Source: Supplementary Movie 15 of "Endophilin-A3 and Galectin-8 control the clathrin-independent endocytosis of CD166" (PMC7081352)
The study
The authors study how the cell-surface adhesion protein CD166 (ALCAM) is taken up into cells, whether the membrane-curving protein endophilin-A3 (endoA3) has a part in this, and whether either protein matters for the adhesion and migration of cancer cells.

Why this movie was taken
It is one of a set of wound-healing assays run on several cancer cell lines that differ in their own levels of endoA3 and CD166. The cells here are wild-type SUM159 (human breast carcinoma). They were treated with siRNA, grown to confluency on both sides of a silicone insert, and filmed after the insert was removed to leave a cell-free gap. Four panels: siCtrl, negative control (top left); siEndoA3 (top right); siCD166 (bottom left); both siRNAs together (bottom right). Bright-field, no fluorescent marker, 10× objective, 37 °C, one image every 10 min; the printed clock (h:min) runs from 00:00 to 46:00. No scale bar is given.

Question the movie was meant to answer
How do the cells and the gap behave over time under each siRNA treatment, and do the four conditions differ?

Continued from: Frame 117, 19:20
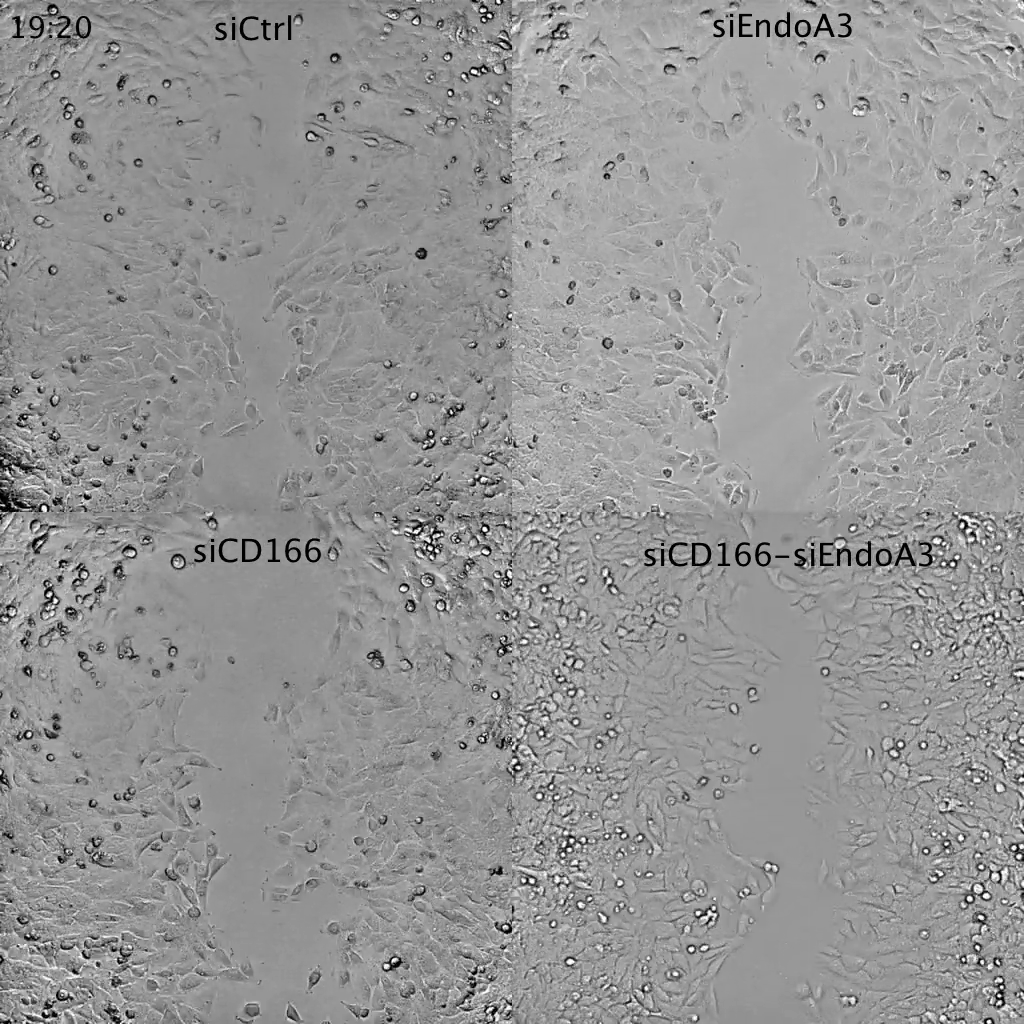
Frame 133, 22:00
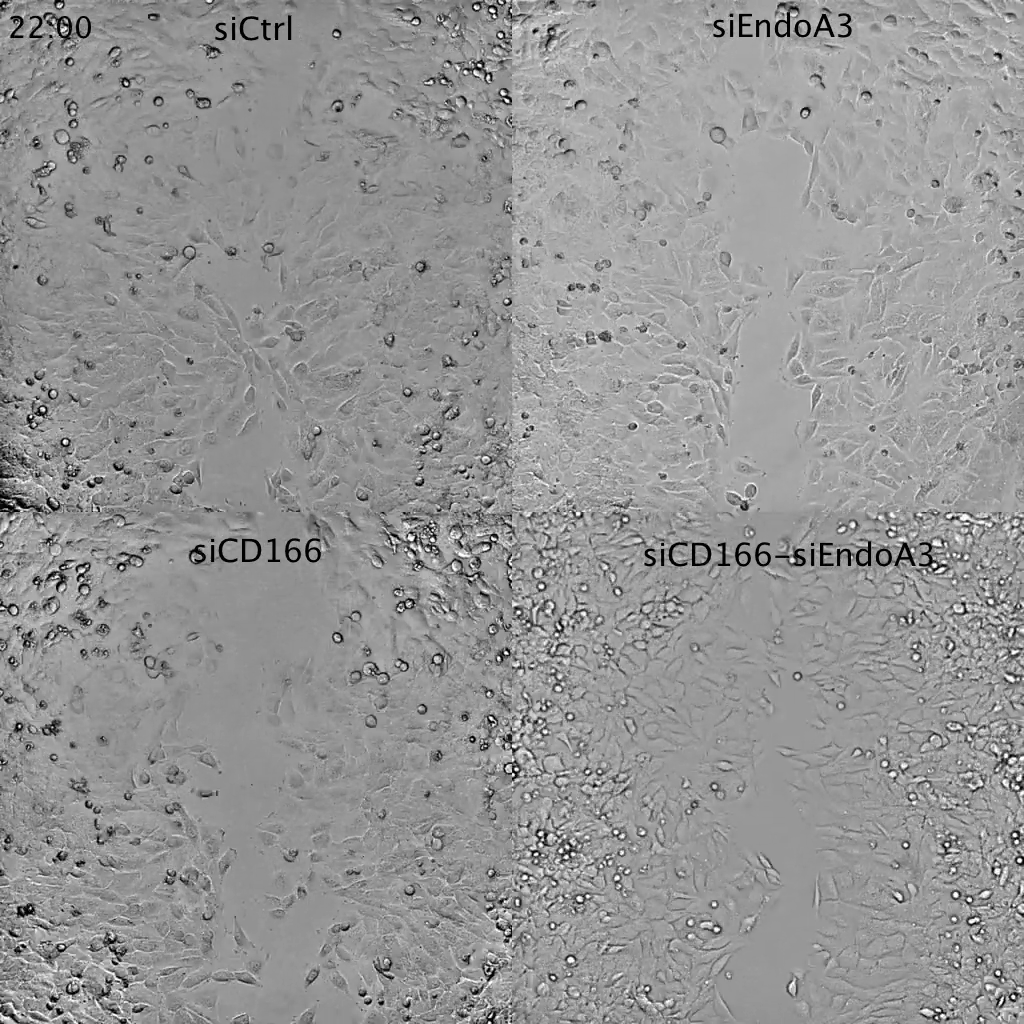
Opposing sheets now begin to meet, so closure moves from advance to joining. In the control, stretched cells from both fronts converge on one point and bridge the gap midway by about 21:40–22:00, leaving open pockets above and below. They probably stop protruding forward on contact (contact inhibition of locomotion) and begin forming cell-cell contacts, though junctions cannot be seen here.

The double-knockdown fronts also join along part of their length, with sparse, elongated cells in the former gap, and the siEndoA3 fronts close a stretch at one end while the rest stays open. Opposing cells can therefore meet without normal levels of either protein, if knockdown is effective. The siCD166 fronts keep narrowing their gap but do not touch, and still lag most beside the rounded cells.

The pair left by the dividing double-knockdown leader spreads again as two spindle cells side by side. Both daughters regain grip within about two hours, so division replaces one leader with two cells at the front.

Only about a fifth or less of the starting gap remains open in control, siEndoA3 and double knockdown, with the double knockdown if anything ahead, against about a third in siCD166. EndoA3 loss therefore has no clear effect here, while the siCD166 lag is distinct in this field.

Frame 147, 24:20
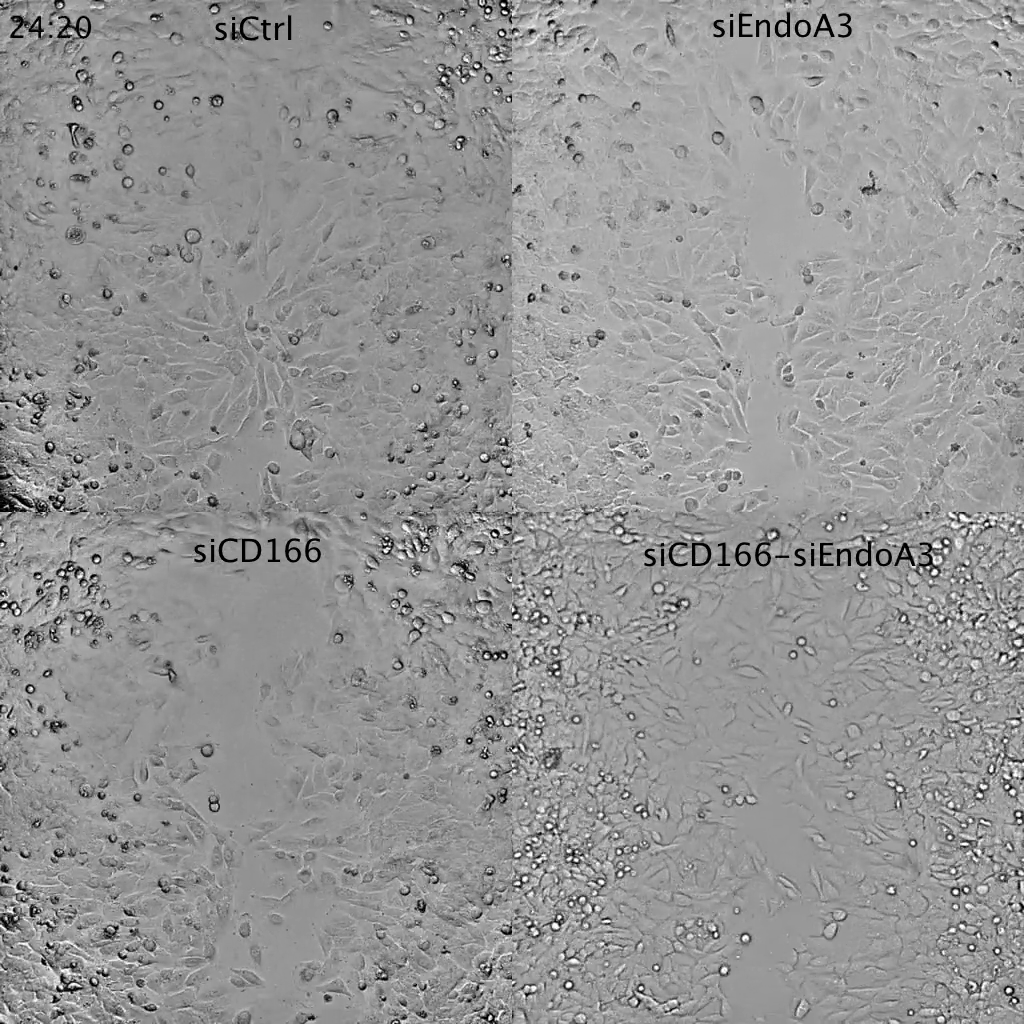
Closure now spreads from the first contacts: once opposing cells meet, the pockets between them fill from the edges. In the control, the upper pocket is mostly covered and only a small lower one remains. Stretched cells lie parallel at the meeting point and still fan back into both sheets, so the seam has joined but is probably still under tension.

In the double knockdown, the upper pocket fills with sparse, elongated cells. The two daughters of the former leader move forward together as spindle cells and almost span the remaining gap, so leadership resumes soon after division. The siEndoA3 fronts nearly bridge their gap midway, leaving a narrow channel.

The siCD166 fronts come within about a cell of each other in one stretch, but the gap remains wide beside the rounded cells. A front cell there rounds up and later appears as a tight pair, probably a division, so proliferation may help supply cells.

siCD166 still lags, but one unevenly seeded field cannot separate lost CD166 from poor sheet condition.

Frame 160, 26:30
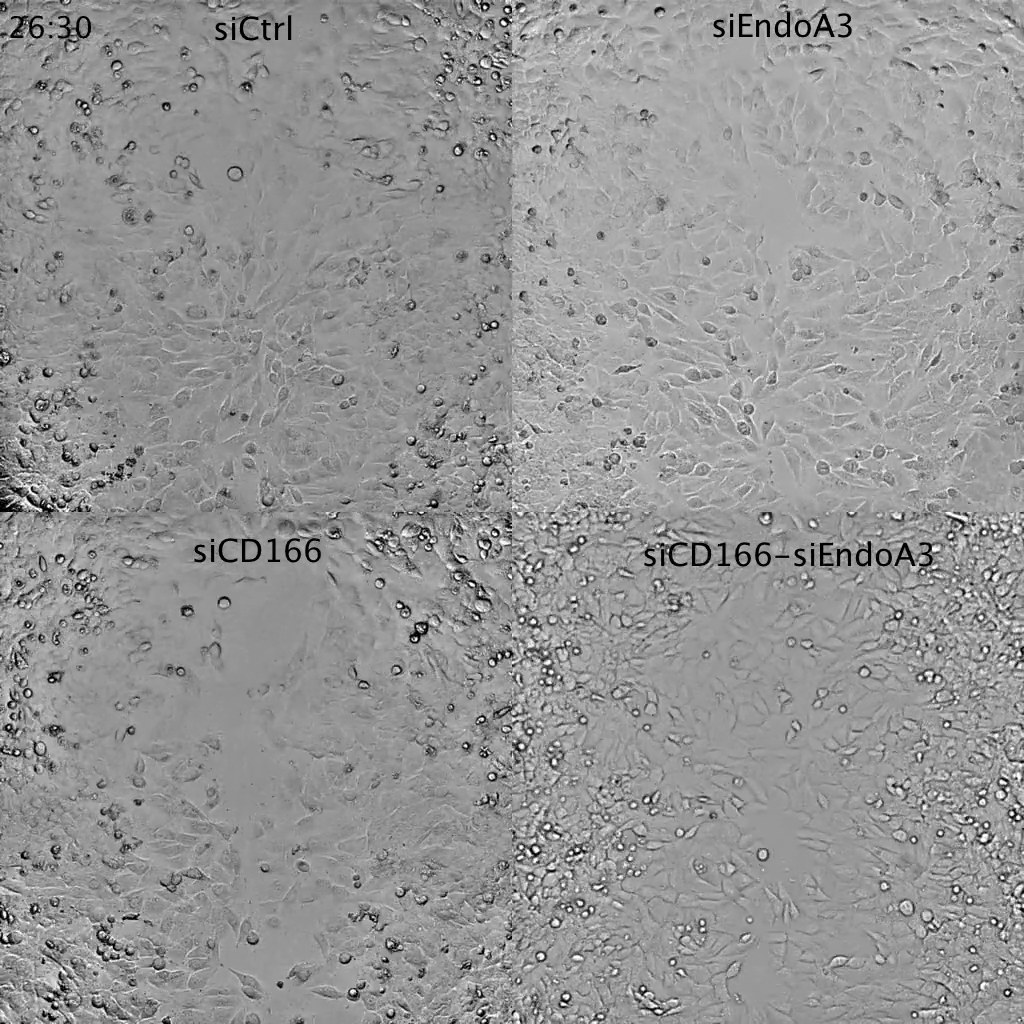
The sheets are now mostly joining rather than advancing, and the siEndoA3 sheets change most. Their narrow channel is bridged along its lower half, where elongated cells from both sides converge on one point and fan back into their sheets, much as the control cells did about four hours earlier. Front cells probably turn traction against the substrate into tension across the new contacts. Only a pocket above and a small one below remain, so endoA3 loss, if effective, delays joining modestly at most and does not prevent it.

The control is almost continuous, with its lower pocket nearly filled. In the double knockdown, spindle cells where the pair had been now bridge the gap, splitting it into two shrinking pockets.

The siCD166 fronts narrow to a thin strip midway, and stretched cells reach into the lower opening. The tight pair at that front loses its rounded form and merges with the margin, supporting division. The gap remains widest beside the poorly spread cells, so siCD166 still lags, but the double knockdown does not share that lag.

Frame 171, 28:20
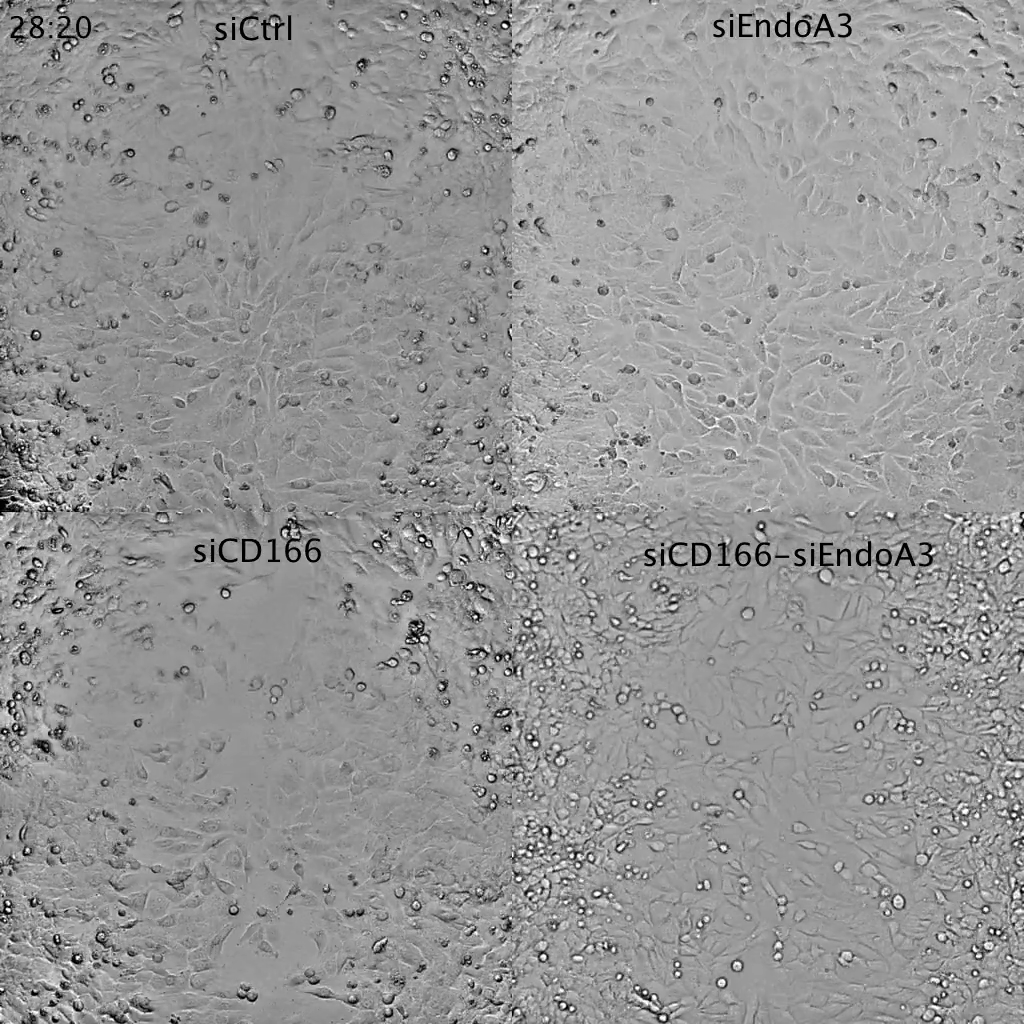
Three of the four seams are now nearly sealed, and the siCD166 sheets are only beginning to join. The control's lower pocket has filled, and its cells lie stretched along the seam with little bare substrate left. In siEndoA3, the small lower pocket closes and the upper one shrinks to a faint remnant, while the double-knockdown cells spread across most of the larger pocket and leave the main opening at the lower end.

In siCD166, the midway strip thins until opposing cells appear to touch, and a spread cell now occupies part of the lower opening. The upper gap stays open. A front cell beside it rounds up over about an hour and then gives way to neighbouring rounded cells, probably a division. Another tight pair sits where a stretched cell had reached into the lower opening, perhaps also daughters. Reduced CD166 therefore does not visibly block division at the front, so the lag more likely reflects weaker spreading or poor local sheet condition. The double knockdown's faster closure still argues against a simple requirement for CD166.

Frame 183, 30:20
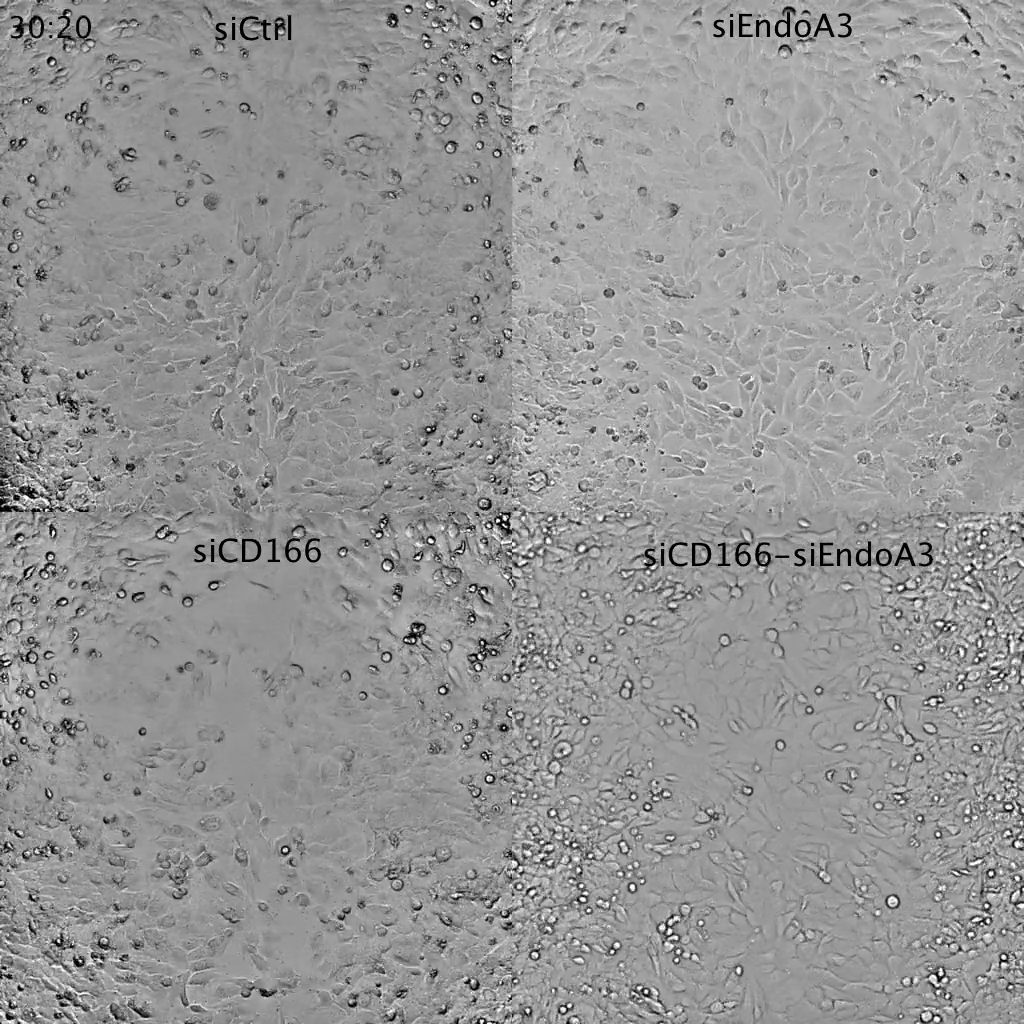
Closure is now mostly remodelling of joined sheets, except in siCD166. The siEndoA3 cells cover their upper remnant, and cells there stretch and fan from the new seam, repeating the pattern seen lower down. This again suggests that cells meeting across the gap take up tension before settling. The control seam stays closed, with elongated and rounded cells packed along it. The double-knockdown cells spread over most of what was bare and leave little more than a narrow opening at the lower end.

In siCD166, stretched cells converge below the midpoint and the lower opening narrows, but the upper gap shrinks little. The rounded neighbours on its margin flatten again, which supports division there. Opposite them, another cell rounds up and is soon replaced by a close pair, probably daughters. Cells at this front can therefore apparently divide and re-spread, yet the front barely advances, which points to weak local migration rather than a shortage of divisions. The double knockdown still does not share this lag.

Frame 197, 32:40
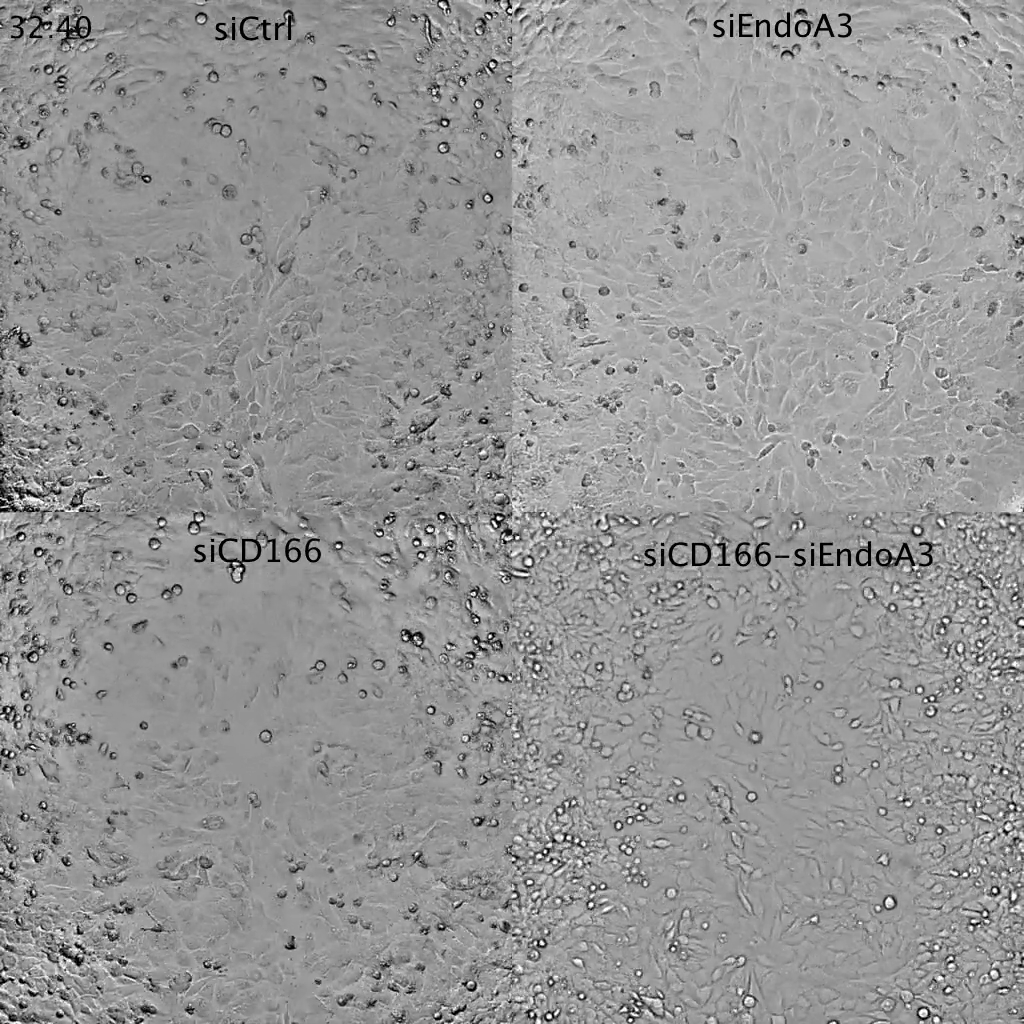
In siCD166, cells now enter the last open area partly by flattening very thin, while several front cells round up. Faint, spread cells occupy parts of the upper gap that looked bare, and the lower opening is mostly covered, although low contrast makes the remaining bare area hard to judge. On one margin a cell rounds and within about an hour becomes two adjacent cells, almost certainly a division; an elongated cell at the top of the gap also rounds and ends as a tight pair, probably daughters. Another cell, rounded in the gap itself, stays single for about an hour and a half, so it could be in a slow mitosis or only weakly attached. Cells given this siRNA therefore keep dividing while their fronts finish late.

In the double knockdown, spindle cells line up along the lower seam and leave little open substrate. The control and siEndoA3 sheets remain continuous and only rearrange. The siCD166 lag is shrinking, and since the double knockdown closed sooner, it cannot yet be assigned to CD166 loss.

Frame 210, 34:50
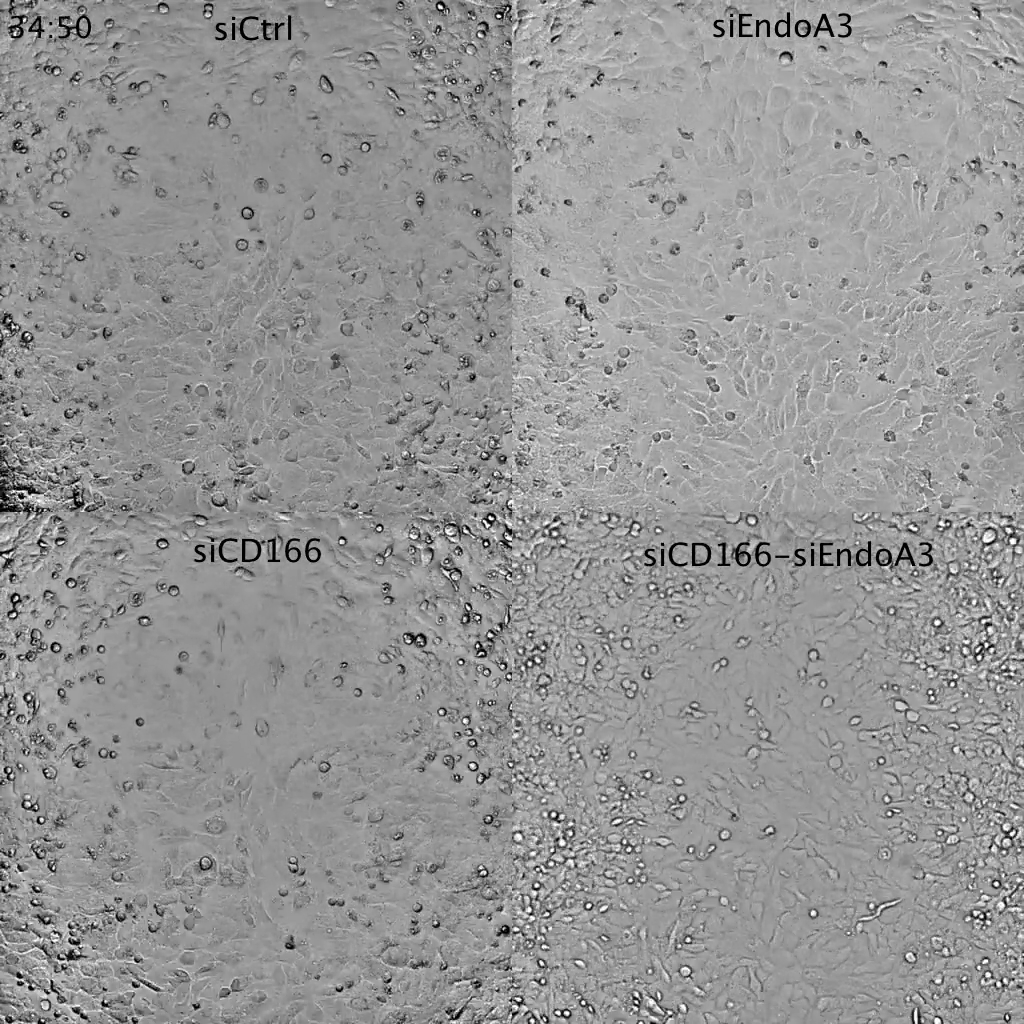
In siCD166, the cell that had rounded in the open gap now shows signs of division. It stays round until about 33:10, becomes a tight pair by 33:20, and then closes up again into one rounded outline by 33:50 before flattening into a single pale oval with a line along its middle. The pairing favours a slow mitosis, more than two hours after rounding, over the weak attachment left open earlier. Whether two daughters now lie side by side or cytokinesis failed cannot be seen without a nuclear or membrane marker. Either way, integrin adhesions were probably rebuilt directly on the substrate, since few neighbours surround it. The tight pair at the top of the gap also flattens, and a thin spindle cell becomes distinct below it, so cells keep occupying this last area by re-spreading, in part after division. How much bare substrate remains is still hard to tell, because very flat cells give almost no contrast.

The other three sheets stay joined and only rearrange. Cells round up near the control seam, possibly entering mitosis; siEndoA3 cells near the top of theirs lie broad and flat; and double-knockdown cells spread more evenly along the lower seam. The siCD166 delay therefore persists without any visible failure of re-attachment.

